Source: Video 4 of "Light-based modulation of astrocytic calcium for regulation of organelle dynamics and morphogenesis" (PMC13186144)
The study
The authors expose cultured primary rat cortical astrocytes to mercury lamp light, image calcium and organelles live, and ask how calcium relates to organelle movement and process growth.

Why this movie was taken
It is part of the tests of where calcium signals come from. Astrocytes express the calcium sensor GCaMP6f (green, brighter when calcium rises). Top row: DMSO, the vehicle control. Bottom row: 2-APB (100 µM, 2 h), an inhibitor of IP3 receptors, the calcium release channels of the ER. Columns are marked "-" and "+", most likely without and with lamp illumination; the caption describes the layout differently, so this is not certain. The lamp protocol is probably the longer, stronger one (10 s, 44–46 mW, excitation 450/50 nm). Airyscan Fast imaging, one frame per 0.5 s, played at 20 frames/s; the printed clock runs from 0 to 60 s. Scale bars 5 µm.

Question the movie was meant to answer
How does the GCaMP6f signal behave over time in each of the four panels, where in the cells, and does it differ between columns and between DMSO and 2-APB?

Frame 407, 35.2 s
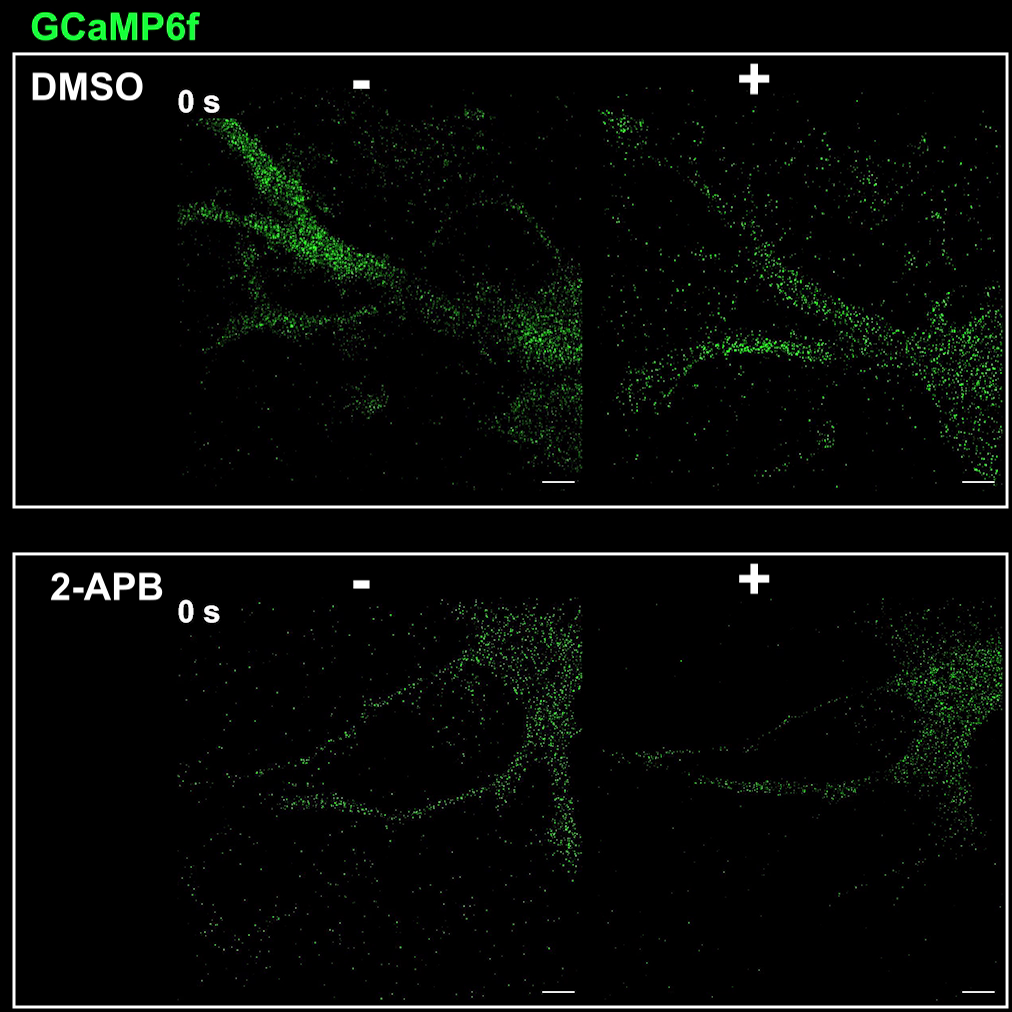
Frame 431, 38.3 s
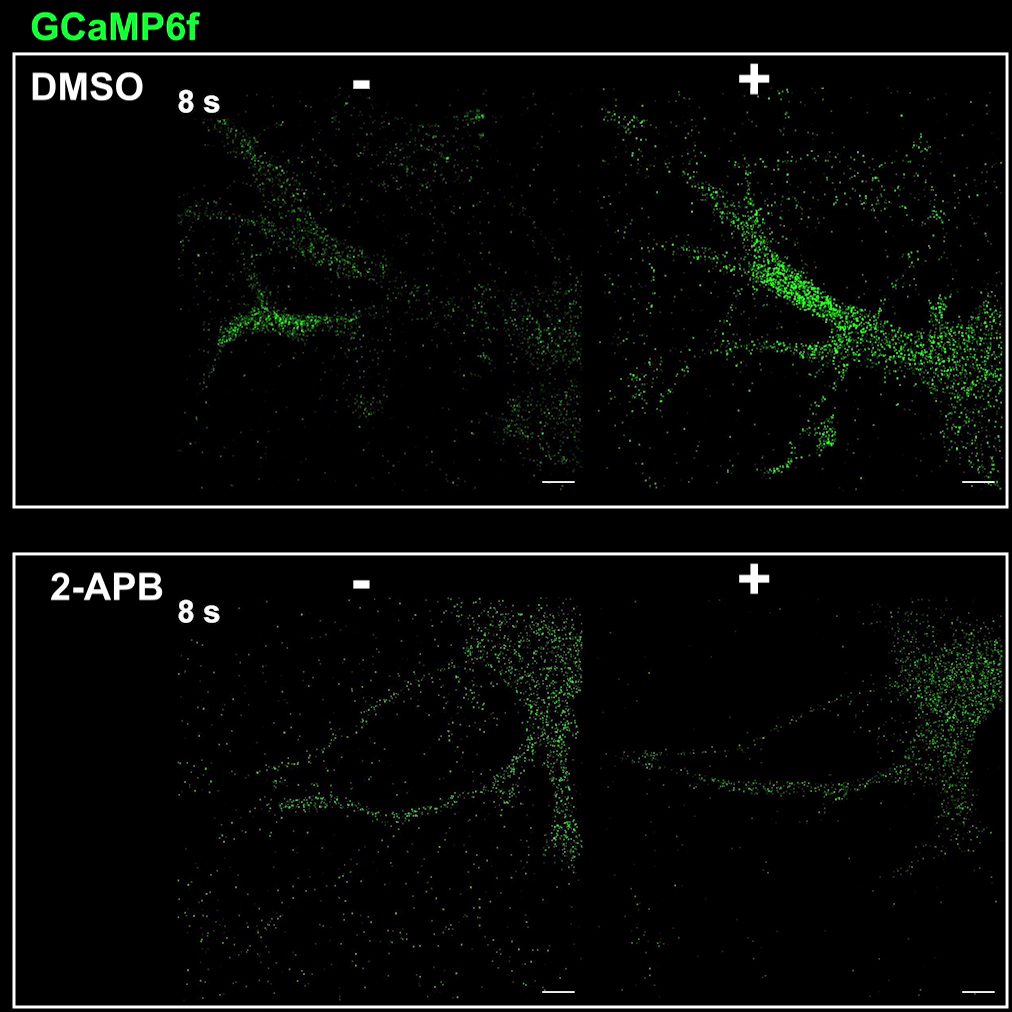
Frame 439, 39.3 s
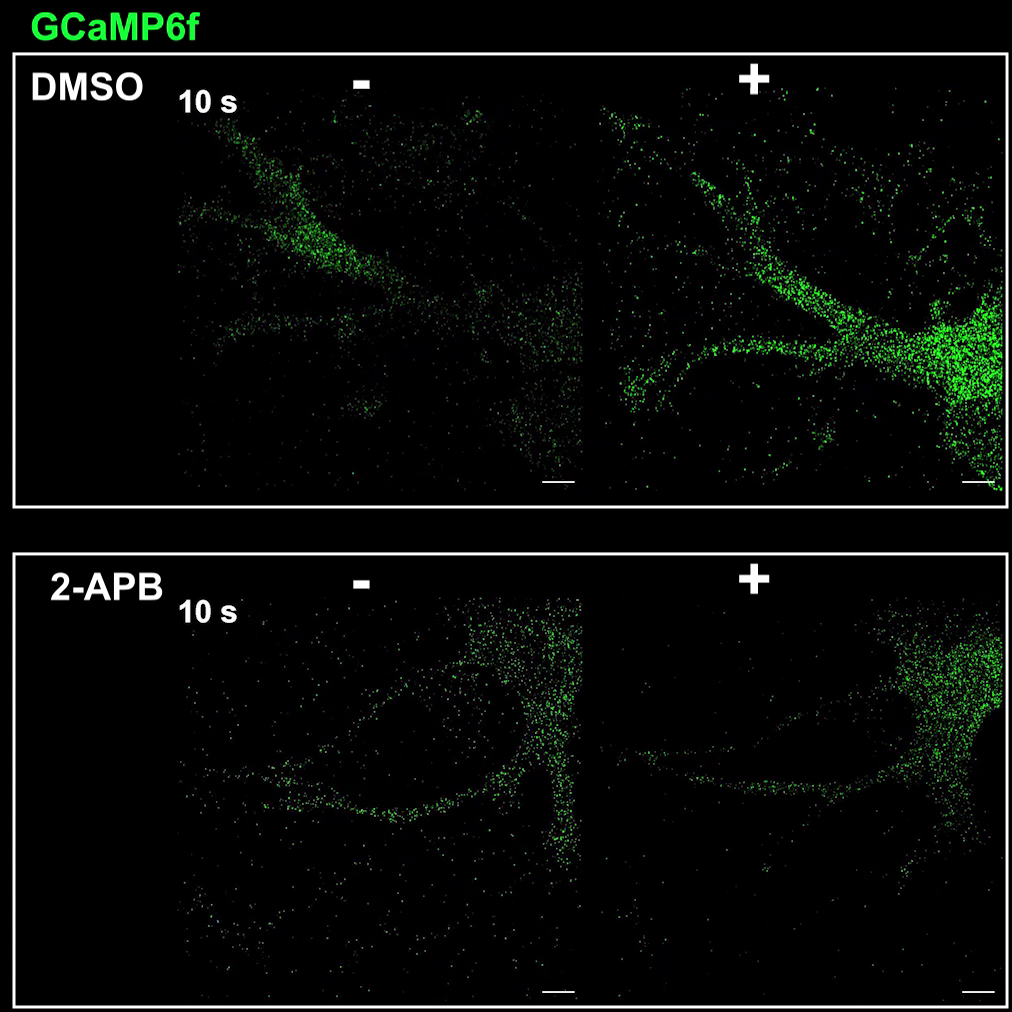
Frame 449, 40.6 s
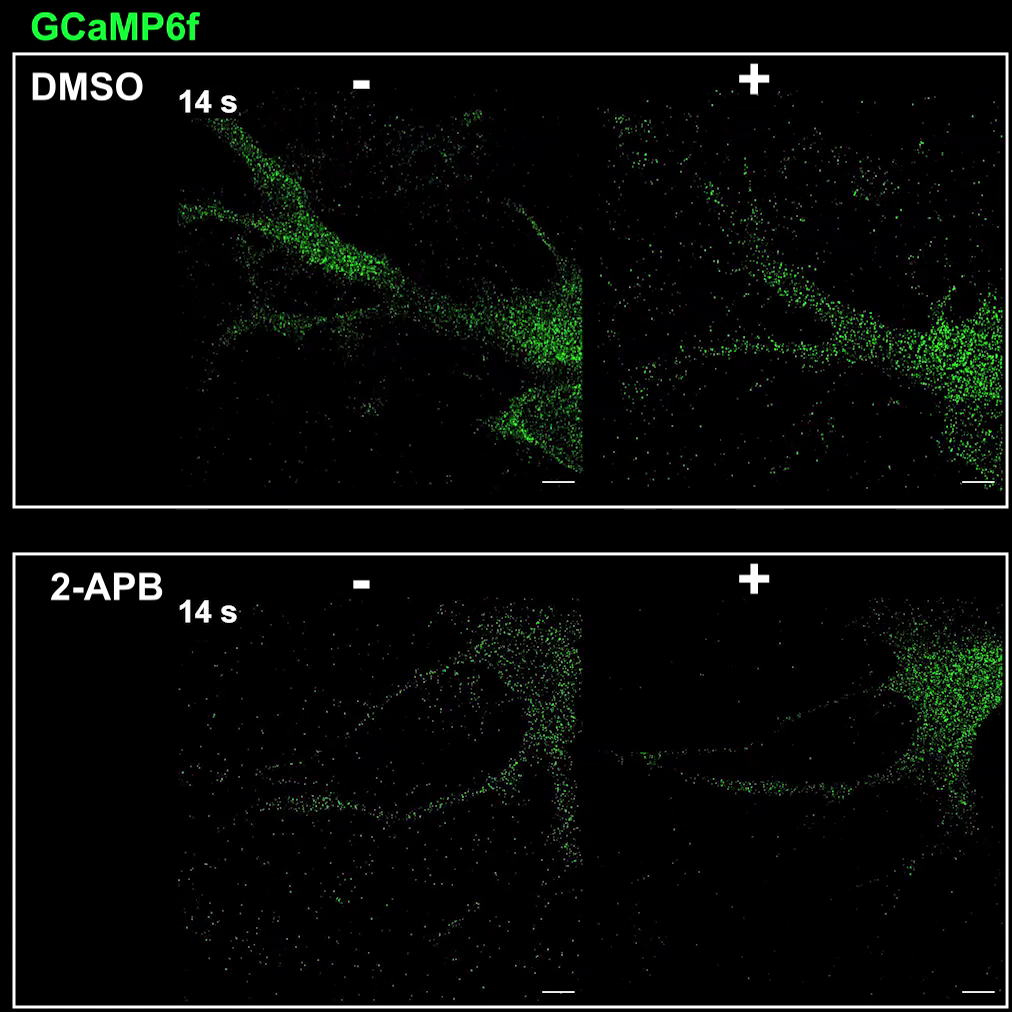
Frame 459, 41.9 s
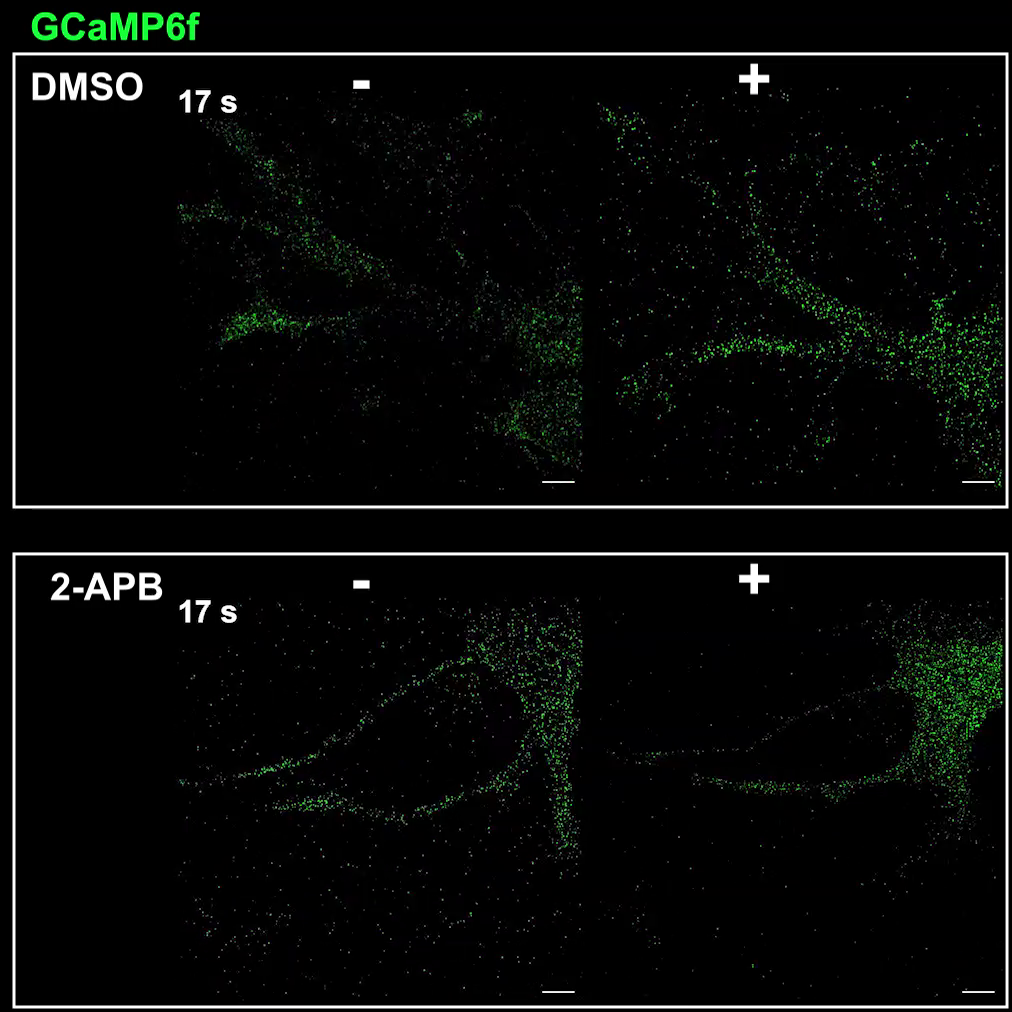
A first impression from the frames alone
Process and soma behave like two calcium oscillators with different periods that drift in and out of step. Seen across the notes and sheets: the upper processes are bright near clock 0–1, 13, 22, 30, 38, 50 and 57–58 s, whereas the soma surges near 1, 14, 27, 38, 50 and 59 s. The processes fire at 22 s without the soma, then the soma fires first at 27 s and its signal spreads outward to reach the processes at 30 s. The two coincide at 38 s, and by 50 and 59 s the process leads again. Inference: the reversals of direction need no change in stimulus. Two release compartments with their own recovery times would produce them, with whichever is ready first leading and a compartment that has not recovered failing to follow. The narrow stretch between them often stays dim, which fits weak coupling. The process count is small and depends on which peaks are accepted.

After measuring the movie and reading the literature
Calcium surges change order between process and soma
In one lamp-stimulated cultured astrocyte, calcium surges usually appeared in a process before the cell body, once in the reverse order and once in the process alone; one minute of recording cannot show that these are two separate clocks.

Start with what counts against a strong story. Across five process-soma paths in at least three astrocytes, 10 of 17 soma surges had a process partner within 3.1 s, no more than chance (p = 0.27). In the main cell it was 5 of 5, still p = 0.08. Timing alone therefore proves neither a shared wave nor two separate clocks.

The first reader's observation is sound. In this lamp-stimulated cell, process peaks fall at 0, 13, 22, 30, 38, 51 and 57 s and soma peaks at 1, 15, 28, 39, 51 and about 60 s. Of five scorable pairs the process rises first in three, the soma in one and one is a tie; the process event at 22 s has no soma partner. The order in four of five survives resampling and a change of threshold, though the size of the delay does not always. The same path at rest shows no surges.

What stills cannot show is the path between. Onsets form slopes: at 27 s from soma outward at about 17 um/s; at 13 and 57 s inward with a pause near the base of the process; at 38 s both ways from that base. The trunk looks dark but rises with every soma surge, more than an off-cell strip beside it, and stays flat at 22 s. In this cell I favour one excitable cell with movable start sites and a border that surges cross sometimes. That rests on few events, with only one clear soma-to-process case.

Elsewhere process and soma look less linked: unpaired process events are 3 of 5 in the DMSO "+" panel, 2 of 2 and 4 of 6 in the 2-APB "-" cell, and 4 of 5 in Video 5. So independent release remains a serious rival. Two fixed periods do not follow from it, because process intervals vary. Recovery time alone fits the main cell narrowly but not these panels. Why a surge pauses or stops is untested. The soma and process tips leave the frame.

The paper reports cell-wide waves preceded by multifocal spikes and counts events. Figs 3, S2 and S3 plot calcium traces from process regions. I found no process-soma order, delay or failure in what I read. The nearest paper, PMC11089000, already shows process-first delays and process events that fail to reach the soma in vivo. What is left is a small new example: the order changing from surge to surge in one cultured cell.

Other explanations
1. Largely independent process and soma release with own rates (the reader's idea, without strict periods), 0.3. For: unpaired process events 1 of 6 main, 3 of 5 DMSO "+", 2 of 2 and 4 of 6 in the 2-APB "-" processes, 4 of 5 V5; pooled pairing p = 0.27; process spectrum has an 8.8 s peak as strong as its 12.8 s peak, while the soma has 12.1 s. Against: ordered onsets through the trunk in the main cell. Two regular clocks specifically: 0.1 (included in the 0.3), as process onset intervals vary from 7.4 to 12.3 s and 60 s holds only 6 or 7 events.
2. Recovery time alone decides pass or fail, 0.1. For: in the main cell the blocked event comes 6.7 s after the last soma onset, the passing one at 56 s comes 7.4 s after. Against: in DMSO "+" a process event 12.2 s after a soma onset had no soma partner; 2-APB "-" events at 0.7, 15.6, 18.3 and 21.2 s had none with no earlier soma surge in view. Surges before the record are unseen.
3. A source outside the field drives both, 0.1. The soma and process tips are cut by the frame. Against: a single fixed source cannot give both soma-first and base-first orders with fixed delays.
4. Display, bleaching, focus, repeats: rejected.
These overlap in part.

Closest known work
PMC11089000 (Rupprecht et al. 2024; opened in passages), nearest: in mouse hippocampal astrocytes in vivo, activity moves on average from processes to soma over seconds, while some events "started in distal processes but then decayed and failed to activate the cell body"; failure relates to prior calcium and arousal. Same: process-first delays of seconds, unpaired process events. Left as new: in lamp-driven culture, order changing from one surge to the next in one cell (1 soma-first of 5), and pauses at one place.
PMC6284150 (compartment model, 2018; opened in passages): processes coupled to soma by diffusion, soma spikes can trigger process spikes if diffusion is large; cites Bindocci 2017 for global events arising from several loci at once. A model, not a recording.
PMC6726244, PMC7957061 (openings only) and PMC13330710 (opening only): related modelling and perspective.

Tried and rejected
All pairing tests failed to separate coupling from chance: process-soma correlation p = 0.11 (base 0.07, mid 0.17, left tip 0.013), onset distance p = 0.12 to 0.14, window count p = 0.08 main and 0.27 pooled, pooled distance p = 0.10. Dropping the first 7 s gave p = 0.04 (process) and <0.01 (base), one of several variants, so little weight. Trunk correlates with soma (0.87) far more than with process (0.61), and is explained mostly by soma (0.72 v 0.19): it behaves as part of the soma side. V2 kymographs too dense. Rest path in the main cell shows no surges. Spectra: record too short.

